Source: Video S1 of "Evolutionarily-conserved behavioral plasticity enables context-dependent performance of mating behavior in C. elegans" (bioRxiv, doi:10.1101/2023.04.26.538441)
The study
The authors film mating in the nematode Caenorhabditis elegans under different conditions, comparing males on standard agar plates with males in liquid, and ask how growing conditions and experience affect mating performance.

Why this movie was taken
It is the example recording of adult males with hermaphrodites in liquid medium. The frames are labelled "C. elegans him-5", a mutant strain, with a clock in seconds. The images are greyscale transmitted light, with no fluorescent marker. In the paper's recordings, two males and three hermaphrodites are placed in a 4 µL hanging drop of dilute gellan gum medium mixed with E. coli food, in which worms swim freely; the dark rounded border is probably the drop's edge. Recordings were made at 5 frames per second for 30 min. The file appears to join short clips: the first frame reads 0 s and the last, in a different-looking drop, 9 s, so the clock probably restarts. How these males were raised and the scale are not stated.

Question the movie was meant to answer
What do males do with their body and tail when they meet a hermaphrodite in liquid?

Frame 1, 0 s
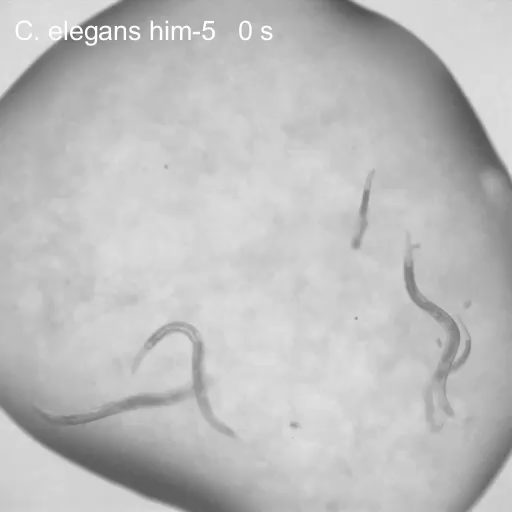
The system is a small mating group of *C. elegans*: males, whose tails carry a cuticular fan, sensory rays, a hook and paired spicules, and self-fertile hermaphrodites, each with a mid-body vulva. The *him-5* mutation raises X-chromosome loss in meiosis, so broods contain many XO males. On agar, from other work, ray neurons detect a partner and trigger backing with the tail pressed to her body. The male scans her, turns ventrally around her ends, stops at the vulva, inserts his spicules and transfers sperm. A surface helps hold both animals in one plane; in a drop, a swimming partner can move away in three dimensions. The recording asks how the male keeps contact there.

Five worms appear to be present, matching two males and three hermaphrodites. Near one side, a slender worm, probably a male, lies against a larger, sinuous one, curving beside her mid-body and apparently crossing her, so a mating contact may already be under way. Two long worms cross elsewhere, probably hermaphrodites meeting by chance. A short, straight worm with one blunt end lies apart and could be the second male, although a tilted body would also look short. One frame cannot show scanning, and neither tail contact with the vulva nor spicule insertion can be resolved.

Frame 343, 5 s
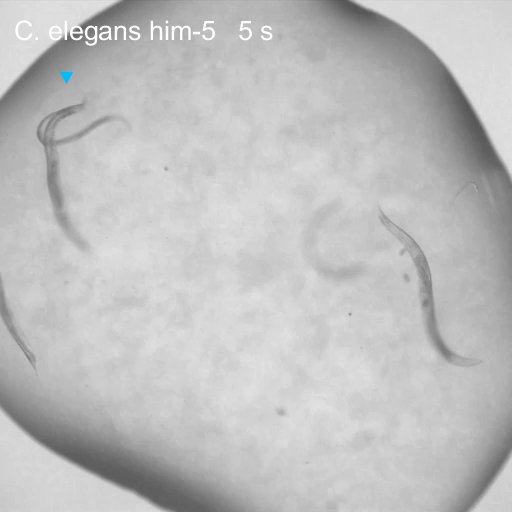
Males meet the holding problem by winding a coil around the hermaphrodite and moving it along her, and the hold can fail at her end. The clock restarts between these two frames, so this is a series of separate encounters. In the first, the male alongside her at 0 s coils around her mid-body by 2 to 3 s, supporting the earlier reading of contact. He loops near one of her tapering ends at 4 s and touches only its tip at 5 s. By 6 s he has rolled into a ring just beyond that tip, with nothing inside it, and a gap opens between them. In the next clip a male coils around a bent hermaphrodite at 2 s, then lies along her toward one end.

The current clip shows first contact. A male swims free at 1 s, meets a hermaphrodite at 2 s and rings her within the same clock second. He is tightly wound at 3 s; by 5 s the ring has opened into loops along her end while his free end reaches away.

Ventral posterior muscles probably contract strongly under ray-neuron touch input; on agar, a male turns at her end by curling his tail sharply ventrally (PMC2715377). Encirclement could keep the tail on her as she bends and swims. Vulva location, spicule insertion and sperm transfer remain unresolved.

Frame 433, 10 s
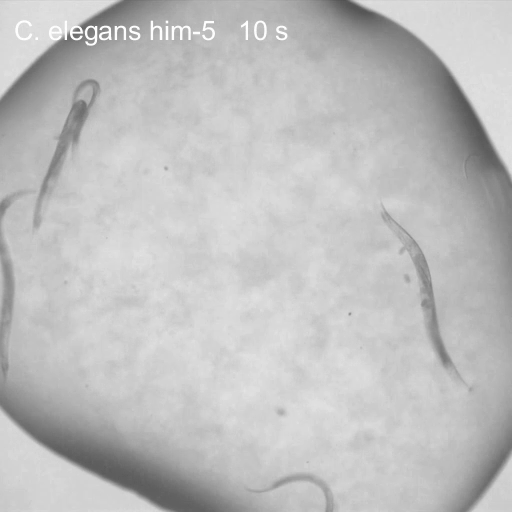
The male keeps hold of his partner while repeatedly changing his grip, so contact in liquid looks like dynamic wrapping rather than one fixed ring. His outstretched free end swings back against her by 6 s, and he crosses her in open loops at 6 to 7 s. He lies almost parallel to her at about 8 s, even following her bent end, then winds around her again at 9 s. By 10 s a narrow loop projects beyond her end while the rest of the pair stays aligned; this is probably him turning around that end, as in a scanning turn on agar.

The earlier idea that the grip loosens without separation is strengthened. Ray-neuron contact probably maintains ventral tail bending while the rest of his body undulates, though some of the loops could come from both animals swimming.

Another worm swims past the far hermaphrodite, probably at a different depth because it is blurred there, and does not stop. Vulva contact remains unresolved.

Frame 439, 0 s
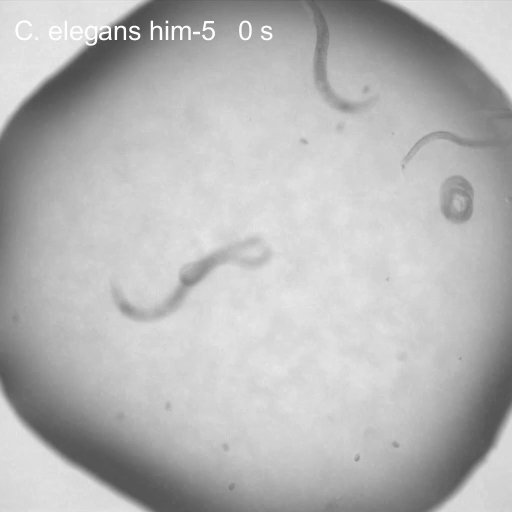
A new encounter in another drop begins with a slender worm, possibly a male, beside one end of a longer worm, but no hold can be confirmed, and the outcome of the previous pair's turn is not shown. The slender worm's end is curled into a small, tight ring that hangs next to the longer worm's tip and encloses no part of her. Within the same clock second the two lie overlapped, with a dense bulge near the longer worm's middle and an open loop at the shared end. The ring could be a male's ventrally flexed posterior starting to take hold, but a worm curling on itself while swimming past would look the same. Both are blurred by depth, so which animal forms each part is uncertain.

If he is a male in contact, his tail flexion and both worms' swimming together change the arrangement within a fraction of a second, much faster than a fixed hold would allow.

Nearby, a compact stack of rings keeps its shape and place. It is probably another worm coiled on itself, since no partner is resolved within it; so tight coiling need not involve a mate. A second slender worm reaches in from the drop's edge toward a larger one, and the two do not yet touch.

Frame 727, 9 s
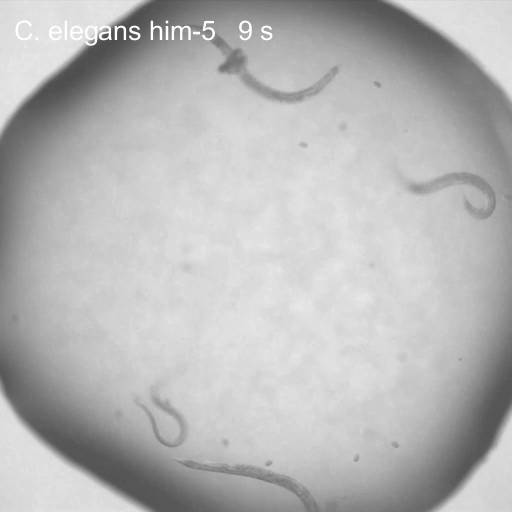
Males take hold with the tail, and the grip can hold or fail. In the first encounter, the slender worm beside the hermaphrodite near the drop's edge meets her end to end at 1 s, hooks one end, probably his tail, around her at 2 to 3 s while the rest of him juts away, and lies along her by 5 s. The central worms meet again and again near their ends, with a brief curl at her tip at 2 s, but no lasting wrap forms, so they may not be a mating pair.

The clock then restarts, and two pairs engage. One male, already coiled at 0 s, loops around his partner at 2 s, stretches parallel to her at 4 s, rings her at 7 s and is knotted tightly around her at 9 s. The other is apart from his hermaphrodite at 0 s, touches her at 1 s, crosses her at 2 s and is knotted around her by 4 s. The knot loosens toward her tapering end at 5 s, he touches only that end at 6 s, and by 7 s a gap separates them while his body still bends into a U or hook.

He probably slipped off her end as she swam, his posterior muscles perhaps still contracted. The other male's re-coiling supports active, touch-guided holding. Spicule insertion and sperm transfer remain unresolved.

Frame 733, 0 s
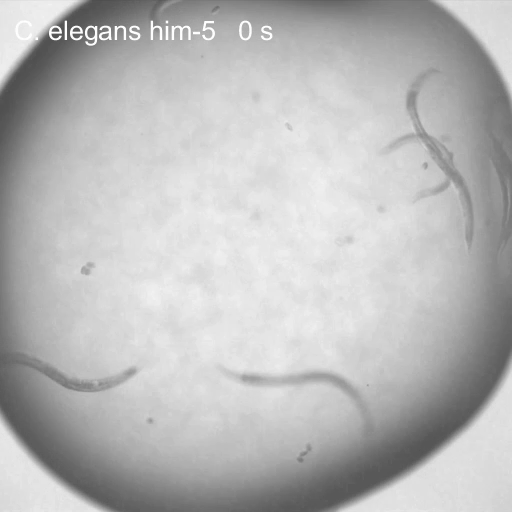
A male in another drop has his body bent around a hermaphrodite's middle, so encirclement recurs in a new set of animals. The clock has restarted, and whether the tightly knotted pair stayed together is not shown. Two slender ends project from the same side of the larger worm, and a faint arc on her far side probably joins them as one male folded in a U around her. Two males crossing her separately is less likely but not excluded.

This loop is more open than the earlier knot. His ventral muscles may be tightening a new grip or relaxing an old one; a single frame cannot tell. He lies near mid-body, where the vulva is, but his tail cannot be identified, so vulva contact is unresolved.

Two other worms swim apart from the pair. Small oval bodies, single or clustered, are probably laid eggs, as expected of self-fertile hermaphrodites.

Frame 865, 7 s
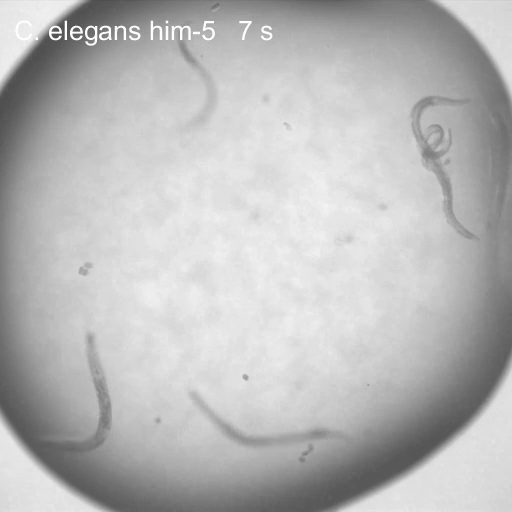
The male keeps his hold on the hermaphrodite by repeatedly winding and unwinding around her while moving along her, which looks like scanning in liquid. One bowed worm lies around her mid-body through 1 s, favouring the single-male reading of the earlier U. At 2 s he is almost parallel to her with a bend near one of her ends. By 3 s she has bent round and he is in a coil of several turns; by 4 s this is a tight knot at mid-body, just beside small egg-like bodies that travel with her and probably mark the vulva.

He does not stay. Still within clock 4 s the knot loosens into a long loop, and at 5 and 6 s one of his ends, probably the tail, stays against her near the end away from the loop's far side while the rest of him undulates free. By 7 s he has wound tightly around her mid-body again, next to the same egg-like bodies.

Losing the vulva, searching toward her end and scanning back would explain this order. Ray-neuron touch probably keeps his posterior flexed ventrally while the anterior keeps swimming. The coil may hold him near the vulva, although spicule insertion cannot be seen.

A third worm comes close to her end at 2 s, then bends away without attaching; the other two keep swimming separately.

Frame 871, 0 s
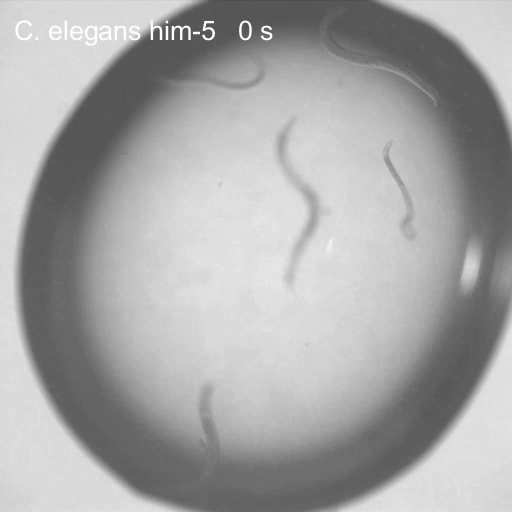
Five worms in another drop appear to be unpaired, probably showing how the animals behave before or between contacts. The clock has restarted, so whether the mid-body coil led to mating is not shown.

The smallest, slenderest worm is probably a male, with one end curled into a small hook and no partner resolved within it. If that end is his tail, his posterior can flex ventrally without a hermaphrodite in its grasp. He may have just lost one, or the tail may curl spontaneously as he swims. This qualifies the earlier idea that ray-neuron touch keeps the tail bent: touch may strengthen or hold a curl that is already there. Tilt in depth could also make a gentle bend look like a hook.

The large worm at the drop's edge tapers to a fine, whip-like tail, as hermaphrodites do. The long central worm, perhaps another hermaphrodite, carries a small mid-body projection that could be her vulva or an egg, but blur leaves this open.

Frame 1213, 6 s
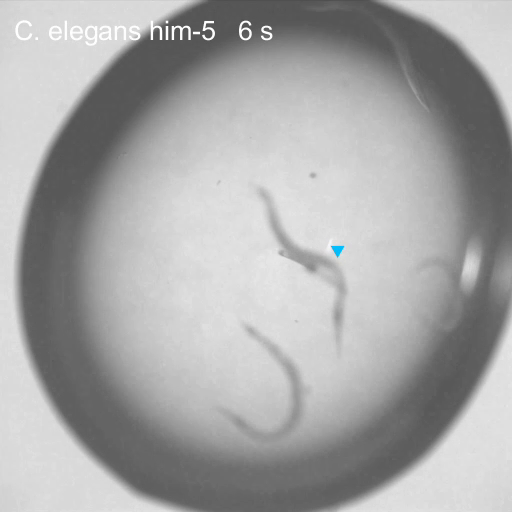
A male can knot around his partner for seconds, work down to her end and then lose her. In the clip that opened with unpaired worms, a slender male near the drop's edge meets the long hermaphrodite at 1 to 2 s and is knotted around her from 3 s. The coil loosens and moves toward one of her ends at 6 to 7 s, a ring sits at that end at 8 s, and at 9 s he touches her only end to end. He curls back onto her tip at 10 s, but in the last moments of the clip, at 11 s, a gap opens between them. Her end probably gives a coil little to close on, so he slips off as both swim. The small worm, probably the other male, swims alone and straightens into a gentle wave, so its earlier hook was temporary.

After the clock restarts, two worms come together in open bends at 0 s. A compact wrap surrounds one worm's middle by 3 s, and at 6 s the male lies partly along her, with one end projecting. Ventral posterior muscles probably tighten on ray-neuron touch, then relax enough for him to scan.

An unpaired worm carries a small mid-body bump that moves with it, favouring a protruding vulva or an attached egg over debris. Spicule insertion remains unresolved.

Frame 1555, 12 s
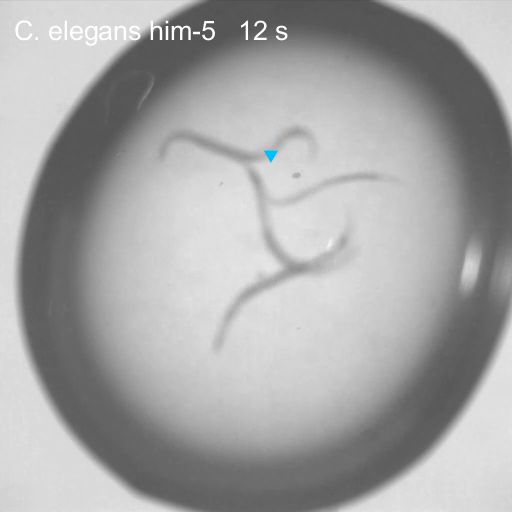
Males knot tightly near a partner's end as well as at mid-body, open the knot and then tie it again. In the first clip, the male lying along her at 6 s touches her only near one end by 9 s, so he has slid or turned; at 11 s he curls a ring around that end, so end contact here was not the start of a loss.

After the clock restarts, a male loops openly around another hermaphrodite near the drop's edge at 1 s and is cinched into a knot near her end from 2 to 4 s. At 5 s the knot opens and a thin end, probably his head, reaches across to an unpaired hermaphrodite while the other end keeps hold, and it still waves free at 6 s. He is coiled tightly again at 7 s, lies along her at 8 s and projects as a narrow loop at 9 s. At 12 s only open crossings remain, and depth overlap hides whether he let go or still touches her.

Ray-neuron touch probably keeps his ventral posterior muscles contracted until he turns or loses her.

A slender, probably male, worm crosses an unpaired hermaphrodite at 4 s but swims alone by 6 s. He may have passed at another depth, so this is not clearly a failed response. Spicule insertion remains unresolved.

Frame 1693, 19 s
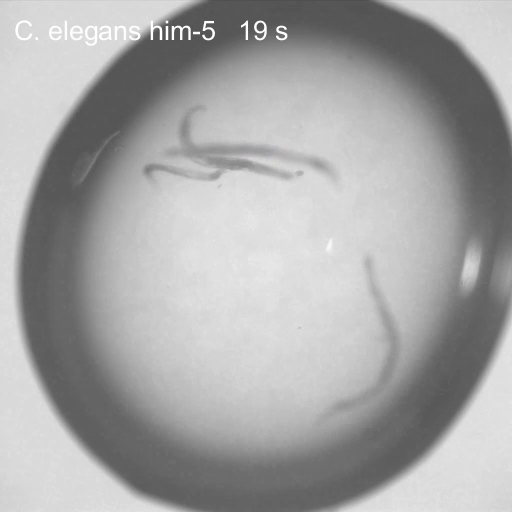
The male did not let go: he moves his grip along the hermaphrodite while she swims, so the open crossings at 12 s were a change of hold. From lying across her at 12 s, he loops around one of her ends by 13 s, rings her near that end at 14 s, then opens out. At 16 and 17 s one of his ends, probably the tail, stays against her nearer mid-body while the rest bends away. He coils near her end again at 18 s and lies largely along her at 19 s.

Ray-neuron contact probably keeps the tail flexed while the rest of him undulates. The mid-body contact could be a pause near the vulva, but his return toward her end suggests continued searching or a lost position. The authors' pointer tracks this pair until 18 s; its meaning is not stated, and spicule insertion cannot be seen.

A hermaphrodite crossing the pair swims away by 16 s. Another still overlaps them, so some crossings may be at different depths.

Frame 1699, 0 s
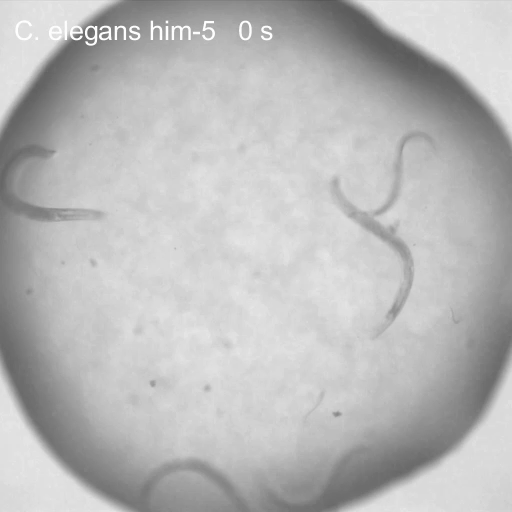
A new encounter seems to begin in another drop, where a slender worm, probably a male, touches a larger hermaphrodite with one end instead of wrapping her. The clock has restarted, so the previous pair's outcome is not shown. Within the same clock second, that end goes from beside one of her ends to her flank nearer mid-body, close to a small projection that is probably her vulva, perhaps with eggs attached.

If the touching end is his tail, ray-neuron contact may be starting a scan on her vulval side. But her own bending also shifts the contact point, and his head could simply have bumped her. No ring has formed, so wrapping need not accompany first contact. Vulva location and spicule insertion cannot be judged.

Three other large worms bend separately near the drop's edge. Two tiny, thin worms also change their bends, so they are probably young larvae, consistent with eggs hatching.

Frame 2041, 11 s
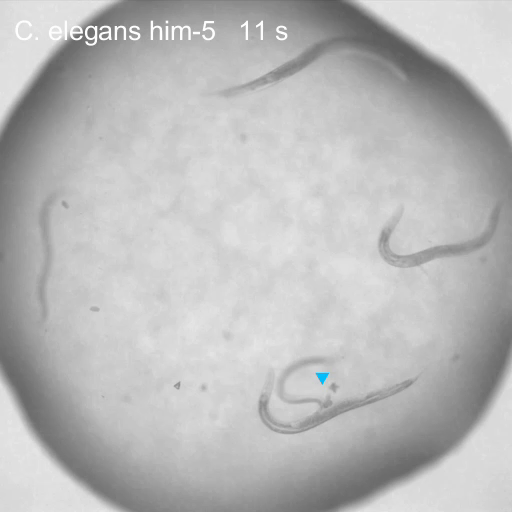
The male now does what scanning is for: he searches one side of the hermaphrodite, turns at each end and stops at her vulval region. In the first clip the first contact was probably his tail, because he wraps her by 2 s. This ring of one or more turns sits right beside her mid-body projection, probably vulva or attached eggs, until 4 s, then slides away and by 6 s he holds only near one of her ends.

After the clock restarts in what looks like the same drop, a male lies along a hermaphrodite, rings her at 1 s and carries the ring to her head end by 3 s. He turns there at 4 s, and his tail end runs down her opposite side, past mid-body at 5 s and almost to her tapering tail at 6 s. He turns again, and at 7 s his tail is at the mid-body projection, where it stays at 8 and 11 s while the rest of his body swings from an S into an open bend. This is the strongest evidence yet for a vulva stop.

Probably hook and postcloacal sensilla neurons, needed for stopping at the vulva on agar (PMC9802279), have replaced ray-driven scanning. Inserted spicules could also anchor the tail, but insertion and sperm transfer are unresolved. A second slender worm, probably the other male, hooks near her tail tip at 3 s, lets go by 4 s and swims alone.

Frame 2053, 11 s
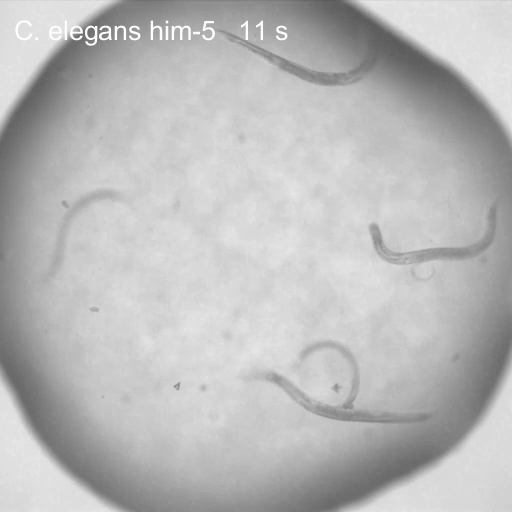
The male's tail is firmly coupled to the hermaphrodite's vulval region: it travels with her while the rest of his body swings free. Within about a second, his body goes from a bend opening toward her tapering tail, through an upright S, to an arc curving back toward her head. His tail end stays at the same mid-body projection throughout. She also straightens her bent anterior and shifts past a loose particle that stays put, carrying both projection and tail along, so the contact survives her own movement.

Swimming waves probably continue in his anterior while hook and postcloacal input keeps his posterior muscles holding position. Inserted spicules could supply the anchor, but tail pressure or adhesion to eggs at the vulva could look the same, and sperm transfer cannot be seen.

The probable second male keeps bending alone. A tiny curled worm beside another hermaphrodite is probably a larva.

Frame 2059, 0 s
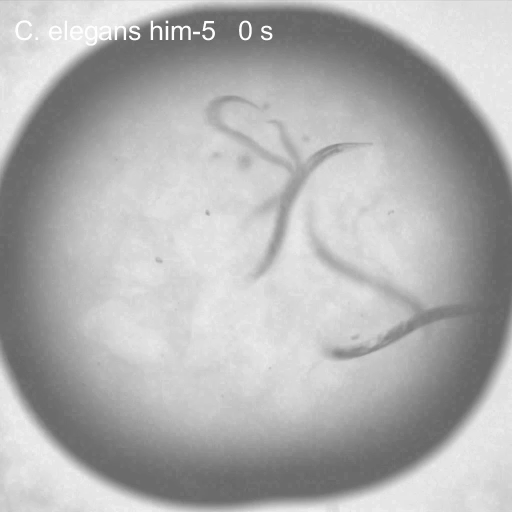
The male's tail stays on the hermaphrodite's vulval region through the last second of his clip, at 12 s, while his anterior arc flattens toward her head. This supports a sustained vulva stop, but the clock then restarts in another drop, so whether he inserted his spicules or transferred sperm is not shown.

In the new drop, two contacts may be under way. A hermaphrodite with a whip-like tail is crossed behind her middle, where a hooked worm's end, a short slender end and a faint end on her opposite side all converge. One male folded around her could account for some of these, probably holding with a ventrally flexed tail; two suitors, or a passing hermaphrodite, remain possible. Nearby, a blurred slender worm meets another large worm's flank with one end and no coil, which could be early tail contact or overlap at different depths. A single frame cannot separate ray-triggered scanning from chance crossing.

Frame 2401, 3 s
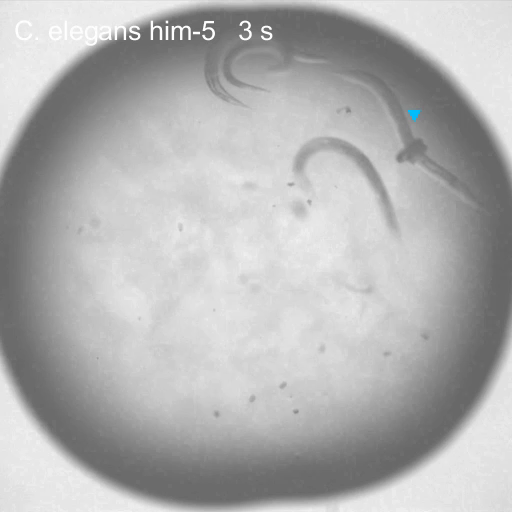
Males again turn partner contact into a tight wrap, then shift it along her. In the first clip, the suspected male is wound around the hermaphrodite from 1 to 4 s, supporting the single-male reading. By 6 s he holds her mid-body region with a more open fold, so he has loosened or shifted without leaving. The other contact has not lasted: a thick worm lies curled alone in a ring, so a ring by itself is not evidence of a male's grip.

After the clock restarts, a male swims free near 1 s and is knotted near one end of a hermaphrodite from 2 to 4 s. At 5 s the coil has moved toward her middle and opened, and he stays attached by one end while his body swings until 7 s; at 8 s he is curled in a ring against her flank. The second slender worm, probably the other male, touches another hermaphrodite with a hooked end at 5 s, lies along her by 6 s and crosses her in loose bends at 7 to 8 s, so that touch probably was the start of a contact.

After another restart, a slender worm crosses a hermaphrodite at 0 s, and a compact knot surrounds a hermaphrodite near mid-body at 3 s. Ray-neuron touch probably drives strong ventral contraction within seconds, although these last may be different pairs. Vulva contact and spicule insertion remain unresolved.

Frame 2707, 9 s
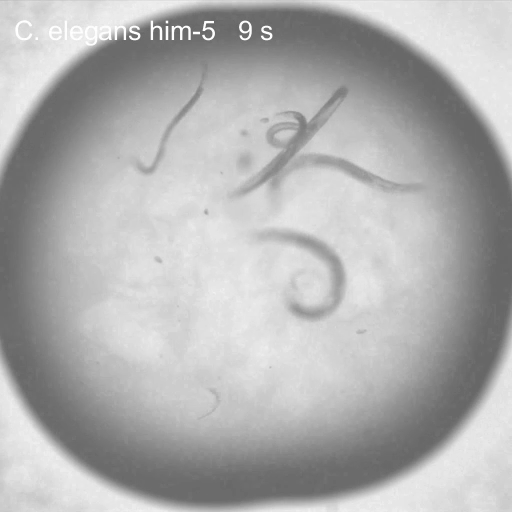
Touch with one end can become a closed wrap within about three seconds, and a closed wrap can travel. In the first clip, the knot slides down to the hermaphrodite's tapering end at 4 s and opens, leaving the male attached to her by one end at 5 s; he loops around her again by 7 s. At 8 s two hermaphrodites have partners: one is enclosed by a compact fold near mid-body, and another is touched on her flank by a slender worm's end, until at 9 s no contact with her is clear. Overlap hides which male is which.

After the restart, a slender male meets a hermaphrodite with one end at 1 s, and by 4 s that end rings her middle while the rest of him extends away. The ring is therefore his, and is probably the ventrally flexed tail tightened by ray-neuron input. He is knotted around her again at 6 s, apparently nearer one end, then projects as a narrow loop from her flank at 9 s, so the grip keeps shifting.

Another hermaphrodite crosses this pair, perhaps at a different depth. A third curls into a spiral without a partner, while a slender worm, probably the second male, swims alone with one end hooked, so a curl alone is not a grip. Vulva contact and spicule insertion remain unresolved.

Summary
A male keeps a swimming partner by winding his flexible body around her and moving the coil along her. The movie joins separate encounters, so times are clock readings within clips. In the first drop, one male coiled around a hermaphrodite at 2 to 3 s, slid to her tip and was off it by 6 s; in a later clip another went from free swimming at 1 s to a ring at 2 s, then wound along her until 10 s. In the second drop, one male was knotted around his partner at 9 s while another had slipped off his by 7 s. In a later clip, a male changed from wrapping to end contact and back between 1 and 19 s. In the clearest vulva encounter, a male carried a ring to her head end by 3 s, turned, ran his tail down her opposite side, turned near her tail at 6 s, reached her vulval region at 7 s and stayed until the clip ended at 12 s. In the last clip, one-end contact at 1 s became a ring at 4 s, a knot at 6 s and a projecting loop at 9 s. From other work, ray neurons guide scanning, and hook and postcloacal neurons support vulva stopping (PMC9802279); the movie shows neither neuron activity nor muscle contraction directly.

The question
The movie answers partly. Males meet hermaphrodites with one end, probably the tail, then often wind around her in a ring or knot of one or more turns. They loosen, slide, turn at her ends and wrap again while the rest of the body bends freely. The ring forming at 2 s in the first drop and the last clip (1 to 4 s) show contact becoming a wrap, and the second drop (7 to 9 s) shows a hold beside a failed one. The vulva clip (1 to 12 s) shows a ring, turns at both ends and then tail placement: at the vulva the tail stays put while the body swings, without a wrap. Spicule insertion and sperm transfer cannot be resolved, overlap sometimes hides which animal is which, and this movie has no agar comparison.

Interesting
1. At the vulva, the male's tail stays fixed for about 5 s while his anterior swings (7 to 12 s). Posterior motor control may be separated from the swimming rhythm, or inserted spicules may simply anchor him. Confidence is high for the motion, low for the cause. Calcium imaging of posterior muscles and ablation of spicule neurons or muscles could separate these.

2. The three clear losses all came after contact had shrunk to one of her ends: by 6 s in the first clip, by 7 s in the second drop and at 11 s in the fourth. Ends may be weak points where a wrap slips, although other males knotted near ends or turned there and kept hold. Confidence is moderate, because the clips are few and selected. Scoring contact position before every loss in the 30-min recordings would test it.

3. A male that had just slipped off rolled into a tight, empty ring (first clip, 6 s), and slender worms, probably males, hook one end without a visible partner (last clip, 9 s). Tail curling may persist after contact or be spontaneous, with touch prolonging it. Confidence is low to moderate because depth can mimic a hook and coiling also occurs in unpaired, thicker worms. Compare isolated males, recently separated males and ray-ablated males using two-view imaging.

